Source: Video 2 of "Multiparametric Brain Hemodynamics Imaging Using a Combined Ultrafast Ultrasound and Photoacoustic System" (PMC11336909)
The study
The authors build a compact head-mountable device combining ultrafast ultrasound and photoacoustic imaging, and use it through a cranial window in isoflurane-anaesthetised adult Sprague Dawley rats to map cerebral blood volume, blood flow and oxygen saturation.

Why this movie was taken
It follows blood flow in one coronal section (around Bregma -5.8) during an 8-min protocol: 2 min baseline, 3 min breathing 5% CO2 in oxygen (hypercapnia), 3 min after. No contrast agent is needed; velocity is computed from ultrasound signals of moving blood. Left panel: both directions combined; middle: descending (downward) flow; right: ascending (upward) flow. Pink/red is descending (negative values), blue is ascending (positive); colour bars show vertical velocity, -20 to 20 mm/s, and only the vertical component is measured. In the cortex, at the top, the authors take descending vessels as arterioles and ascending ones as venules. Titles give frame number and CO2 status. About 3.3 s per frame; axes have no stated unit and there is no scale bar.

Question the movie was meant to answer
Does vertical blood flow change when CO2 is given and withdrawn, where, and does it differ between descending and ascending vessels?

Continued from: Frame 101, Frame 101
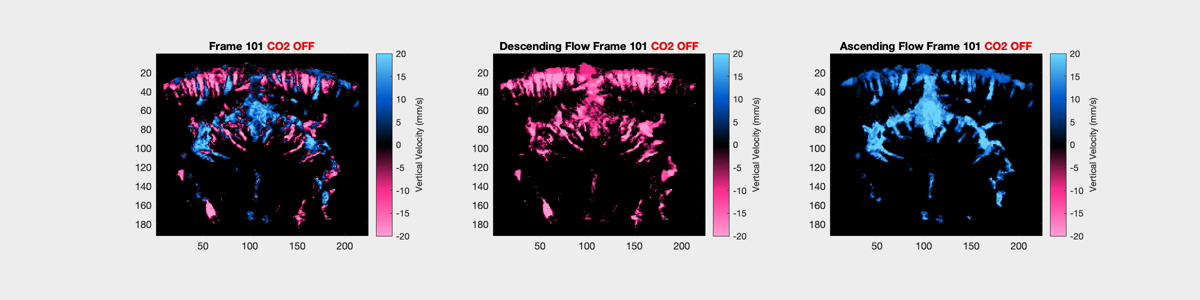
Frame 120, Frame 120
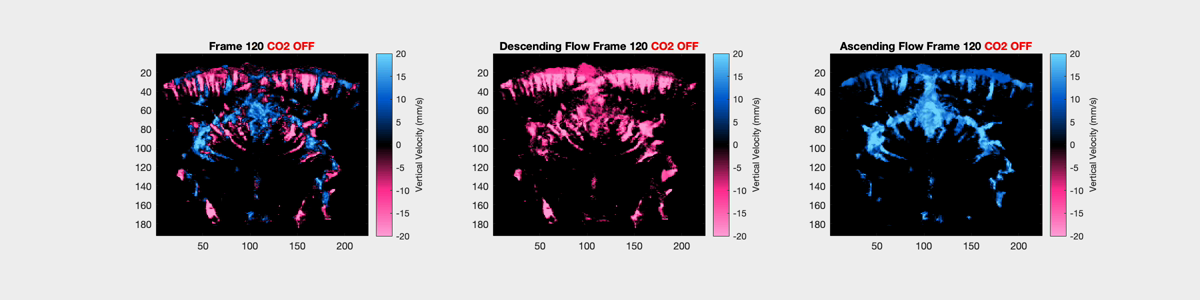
The brain reaches a partial recovery by about 40 s after CO2 stopped and then holds it to about 95 s. The presumed cortical venules settle near 45% above resting flow signal, about half of their peak gain. Descending cortical flow also settles about a third above rest, but unequally: arterioles on one side lose about half of their gain, while on the other they stay almost as full as late in CO2. The midline trunk slows from about 17.5 to 16 mm/s, and the dorsal midbrain vessels, both ascending and descending, come most of the way back to rest. The descending vessels near the base regain much of their length.

This reversal after withdrawal is what returning arteriolar tone predicts, and it ties most of the earlier rise to CO2. What remains in the cortex could be lingering dilation, but it no longer falls, so a drift in pressure, anaesthetic depth or detection is as likely, especially on the side that did not recover.

The deep midline signal is strongest for most of this minute, then shrinks in both directions. A faint surface signal beside the midline, weak late in CO2, returns to its resting strength. Both could be deep or surface vessels recovering, or changes in how well slow flow is detected.

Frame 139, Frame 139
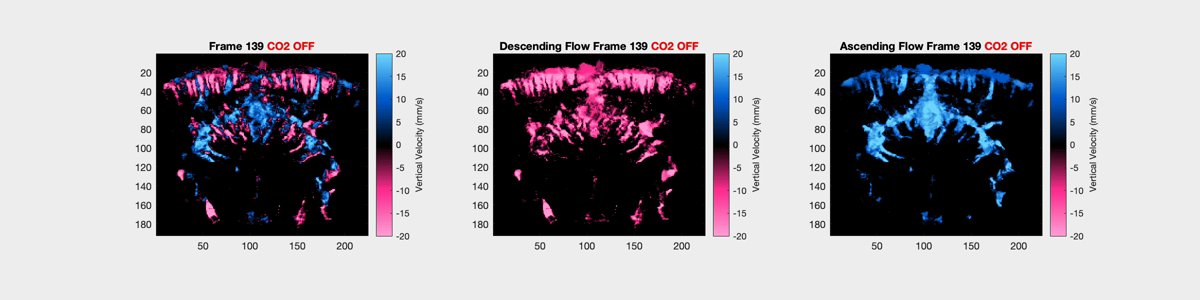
The brain stays at its partly recovered level, from about 95 to 155 s after CO2 stopped. Cortical arterioles remain about a third above resting flow signal and the presumed venules nearly half above, with small swings and no further fall. The dorsal midbrain stays close to rest, and the midline trunk runs at about 15.5 to 16 mm/s, still a little faster than before CO2. Individual arterioles stand slightly more apart midway, but this is no larger than the flicker.

CO2 should largely have cleared by now, so a cortical gain that has stopped falling is hard to blame on washout alone. Lingering change in arteriolar tone is possible; a slow drift in pressure or anaesthetic depth would look the same.

The deep midline signal shrinks within the first 20 s or so, then stays as small fragments, closer to its resting state. Reduced flow in a paramedian vessel is possible, but so is a weak signal slipping below detection. A faint surface signal reappears strongly beside the midline at the end, while the cortical vessels do not change with it.

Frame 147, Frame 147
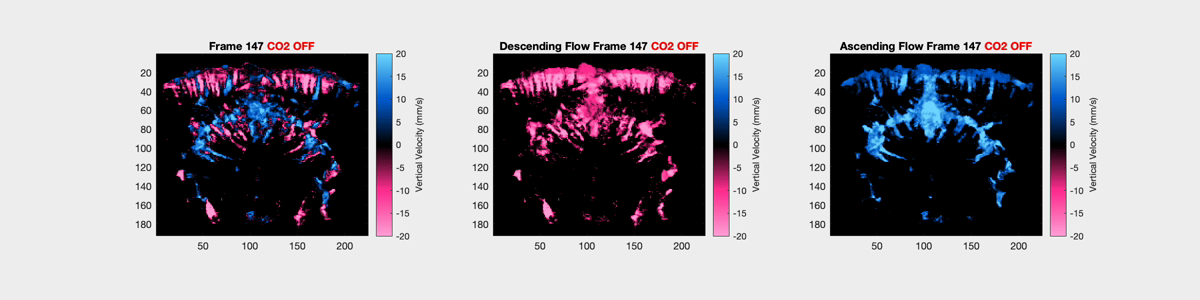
The brain reaches the end of the recording, about 3 min after CO2 stopped, partly recovered. Cortical arterioles fill slightly midway, then separate again on one side; overall they remain about 35 to 40% above resting flow signal, and the presumed venules about 50%, roughly half of their CO2 gain. The midline trunk runs near 15.5 mm/s, a little above its resting 14. The dorsal midbrain is near rest, and its fine oblique vessels lengthen a little in the last few frames without cortical filling.

Nothing falls further here, and the cortex drifts slightly up, if anything. A new, slightly higher level of flow is therefore more likely than a dilation still wearing off, although its cause, such as anaesthetic depth or pressure, is not measured.

The deep midline fragments fade to about their resting strength; that may be reduced flow in a paramedian vessel, or signal slipping below detection.

Overall, CO2 raised flow in both directions, proportionally more in presumed venules than in arterioles, and about half of the venous gain and most of the midbrain gain reversed. What did not reverse in the cortex cannot be credited to CO2 with confidence.

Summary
The brain's arterioles set its blood flow: CO2 acidifies the fluid around them, their muscle relaxes, resistance falls, and more blood reaches the capillaries and veins. Over the first two minutes, cortical and midbrain vessels hold a steady pattern. CO2 comes on at frame 37. From about frame 40 the dorsal midbrain responds first, and by frame 42 cortical arterioles and presumed venules rise together. Late in CO2, flow signal (speed summed over area) is above rest by about 55% in cortical descending vessels and nearly 100% in cortical ascending ones; the ascending midline trunk runs at about 17.5 mm/s instead of 14. Flow swings within single frames on top of this rise, in cortex and midbrain together.

CO2 goes off at frame 92. Flow eases at once, falls clearly by about frame 102, and then levels off. Cortical ascending flow loses about half of its gain, the dorsal midbrain loses most of it, and the trunk slows. Descending cortical flow falls by about half of its gain on one side and barely on the other.

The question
Yes, vertical flow changes with CO2 and partly reverses when it stops. The rise is in cortex, dorsal midbrain and midline trunk. Both directions respond. Presumed cortical venules gain proportionally more than arterioles, and on one side they reverse more clearly. Part of this is real speed: vessels detected throughout go from about 10 to 15 mm/s ascending and from about 11.5 to 16 mm/s descending. Arterioles keep the higher absolute speeds, but many pixels reach the top of the scale, so their gain may be underestimated.

The companion blood-volume movie of the same protocol supports a CO2 effect: volume rises by about 90 to 130% in cortex and 25 to 30% in the dorsal midbrain, then returns to about 20 to 35% above rest and nearly to rest, respectively. The cortical gain left after CO2 stops falling and could be drift. One animal, one section, vertical speed only and no air-only control limit any comparison of sizes.

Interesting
Presumed venules respond more, in proportion, than the arterioles that feed them. Arteriolar widening would limit their gain in speed, while venules, if they widen less, must carry the extra blood faster; the capped scale and a low resting signal in venules could exaggerate this. Fairly sure of the pattern, unsure why. Test with vessel diameters and a wider velocity range.

Descending vessels near the brain base run opposite to the cortex: they shrink soon after CO2 starts and regain much of their extent afterwards. A thin deep midline signal fades during CO2 and then overshoots for about a minute. The blood-volume signal of the base vessels also falls slightly. Blood could be redistributed, but speeds beyond the measurable range or a weaker deep signal could also do this. Sure of the pattern, unsure of the cause. Test with a wider velocity range and repeated CO2.

During CO2, flow swings within seconds in arterioles, venules, cortex and midbrain at the same frames, and the swings shrink again afterwards. The vessels do not shift measurably, so a shared pressure or breathing effect, or brief movement during a measurement, is likelier than local vasomotion. Low confidence in the mechanism. Test with faster sampling, arterial pressure and respiratory recording.

